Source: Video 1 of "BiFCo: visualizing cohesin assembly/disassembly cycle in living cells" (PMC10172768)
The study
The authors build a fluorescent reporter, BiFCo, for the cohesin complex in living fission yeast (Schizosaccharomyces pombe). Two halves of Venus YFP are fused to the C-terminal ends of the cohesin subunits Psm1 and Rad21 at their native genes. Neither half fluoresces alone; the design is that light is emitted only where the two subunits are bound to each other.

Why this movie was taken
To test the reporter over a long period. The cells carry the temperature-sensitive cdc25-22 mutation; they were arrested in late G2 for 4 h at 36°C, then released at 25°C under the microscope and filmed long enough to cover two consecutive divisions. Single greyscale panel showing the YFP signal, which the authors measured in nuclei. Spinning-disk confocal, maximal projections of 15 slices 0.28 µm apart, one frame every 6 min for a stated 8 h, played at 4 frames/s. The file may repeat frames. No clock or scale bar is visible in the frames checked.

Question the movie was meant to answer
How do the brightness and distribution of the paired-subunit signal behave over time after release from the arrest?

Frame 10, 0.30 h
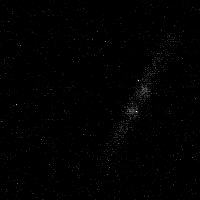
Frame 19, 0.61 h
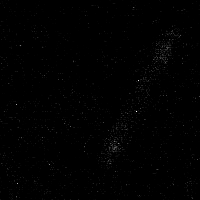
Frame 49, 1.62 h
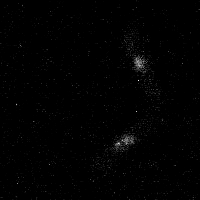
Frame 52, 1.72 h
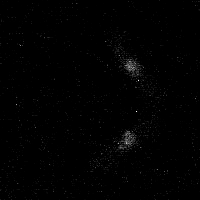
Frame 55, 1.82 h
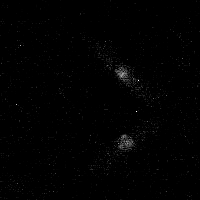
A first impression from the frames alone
Paired Psm1–Rad21 is lost one step after the masses part, not at the split. Seen in frames: two separate masses at 0.30 h, 2.84 h (lower cell) and 3.04 h (upper cell) still hold most of the preceding nuclear signal. By the next time point they are broader and much weaker (about 0.41 h, 2.94 h and 3.14 h). The sister that has not yet divided stays bright at 2.94–2.97 h, so a whole-field focus change or bleaching does not explain the lower cell's loss. Established: separase cuts only a small part of yeast Rad21, and rejoined Venus halves often separate poorly. A large, quick, delayed fall is therefore unexpected for a simple cleavage sensor. Inference: the reporter may be sensing a later anaphase event, such as release of cohesin from stretched chromatin, escape of the C-terminal Rad21 fragment with its Venus half, leakage when the envelope opens, or dilution in a broader mass. The order recurs in three nuclei, but sampling is only every 6 min.

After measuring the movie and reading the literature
Cohesin pairing signal fades as nuclei stretch apart
In dividing fission yeast, light marking joined cohesin subunits fades over several minutes while the nucleus stretches and splits; a distinct wait between split and loss is clear in one of three nuclei in this movie, and its cause was not tested.

When a fission yeast nucleus divides, cohesin must come apart. This movie follows light from joined Psm1 and Rad21. The first reader proposed that in three nuclei the light survives the parting of the masses and is lost one image later.

What could not be tested comes first. Nothing here separates cleavage, release, dilution or leakage: there is no histone in the same cell, no non-cleavable Rad21, and no sum projection. Psm1-YFP is saturated, and Rad21-YFP falls about as much in an undivided neighbour.

The order is clear in 1 of 3 nuclei. The mother shows a clean gap with its signal kept. The upper nucleus is stretched but bridged. The lower one shows two close foci, as it did earlier, and is dim when first seen stretched.

The loss is real in both daughters: 67% and 41% of above-cytoplasm signal, with the undivided upper cell steady while the lower one fades. The mother falls 41%, but its cytoplasm dims too; relative to cytoplasm the loss is only 16%. So the clearest parting has the least secure loss.

Video 2, at 3-min steps, cuts both ways. After correction from two undivided cells, three dividing cells keep 99%, 86% and 74% of their integrated signal at the first parted image; two then fall to about half or less, and the third to 79%. So more integrated loss follows parting than precedes it, which favours part of the first reader's observation. Yet two of three have lost some by then, and simulation shows that maximum projection inflates a split mass by 10-18%. Peak brightness falls earlier, as the mass stretches.

My reading is a fall of several minutes spanning elongation and parting, which 6-min images turn into a step. A true lag of minutes remains possible. In one cut9 cell followed through parting, where the APC/C is blocked, the signal does not fall; that links the fall to the APC/C, not to a particular step.

The source paper already plots this fall. Its histone panel shows BiFCo weak when two masses first appear, and its averages, including this experiment, drop sharply by the oblong image and a little further afterwards. Fig S1 shows BiFCo almost gone by 3 min. The authors discuss residual signal, limited Rad21 cleavage and fragment destruction. They do not measure integrated signal around parting.

The nearest other result is residual cohesin in budding yeast anaphase; fission yeast Rad21-GFP falls about 9% by anaphase onset. What is left as new is a weak tendency of integrated signal to outlast parting, in few cells.

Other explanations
1. A true lag of minutes between parting and full loss (residual cohesin on stretching arms, or slow fragment turnover). For: mother frame 10; V2 central cell; continued loss after parting in 3 of 3 V2 cells. Against: lower nucleus; Fig 2A; mother loss only 16% relative to cytoplasm; projection bias. About 20-25%; overlaps the best explanation in part.

2. Pure spreading without loss. For: peak falls before the integral; projection bias; V2 central cell's small net loss. Against: lower cell's whole-cell signal falls 33% with its sister steady; V2 cell 2 and top cell lose about 40-65% after drift correction. Contributes, not sufficient.

3. Field focus, bleaching or display. For: two undivided V2 cells lose 17% by frame 8; mother cytoplasm dims. Against: lower and upper losses. Strong only for the mother.

4. Envelope opening or leakage: not tested. Fission yeast mitosis is closed (established), so unlikely.

5. Parent proteins fall too. Rad21-YFP: one cell holds 52,634 at frame 5, about 40 px after parting, against 50,600-57,700 before, then about 40,000; an undivided neighbour falls 48,702 to 34,828 by frame 7. So no selective Rad21 loss can be shown, and a bulk late fall is not excluded. Psm1-YFP is saturated. Fig 4B: falls of 29% (Psm1), 50% (Rad21), 68% (BiFCo).

6. APC/C-independent loss. In V3, cut9 cell A keeps its signal: 17,546 (frame 55), 19,041 (64, parted), 24,087 (73). Does not tell cleavage from later APC/C-dependent steps.

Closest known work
PMC10172768 (opened, source): nearest. Same reporter, same fall, 3-min histone panel. Left as new: only that integrated maximum-projection signal tends to outlast the peak and keep falling after parting.

PMC2938479 (passages opened): nearest other result. Budding yeast cohesin and cohesion partly persist after anaphase onset and go during arm recoiling. Different organism and method; already gives the lag idea.

PMC5483010 (passages opened): fission yeast Rad21-GFP falls about 9% by anaphase onset, before fast spindle elongation. Whole Rad21, sum projection.

PMC4191886 (passages opened): human chromosome separase sensor cleaved about 6 min before anaphase onset; artificial substrate.

PMC9042573 (passages opened): Rad21 cleavage and DNA release; no live timing in the passages read.

PMC9586560 and PMC12604858 (abstracts in search only): anaphase cohesin in budding yeast.

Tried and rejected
First axis for the lower cell missed its nucleus; redone in a check. Frame 82 dropped as a glitch. One V2 trace ran into the saturated panel border, and its corrected version touches a cell near the edge, so it is unused. V2 cell y320 is unused: its start is unstable (1.21 to 0.73 within five frames). Psm1-YFP traces rejected for saturation and neighbours. A clipped Rad21 band was replaced by segmentation. V3 is a merged colour display, so qualitative. Drift correction rests on two cells, one of them losing signal by frame 13, so later frames are not corrected. My earlier statement that the integral starts to fall at elongation in V2 was narrowed after drift correction.

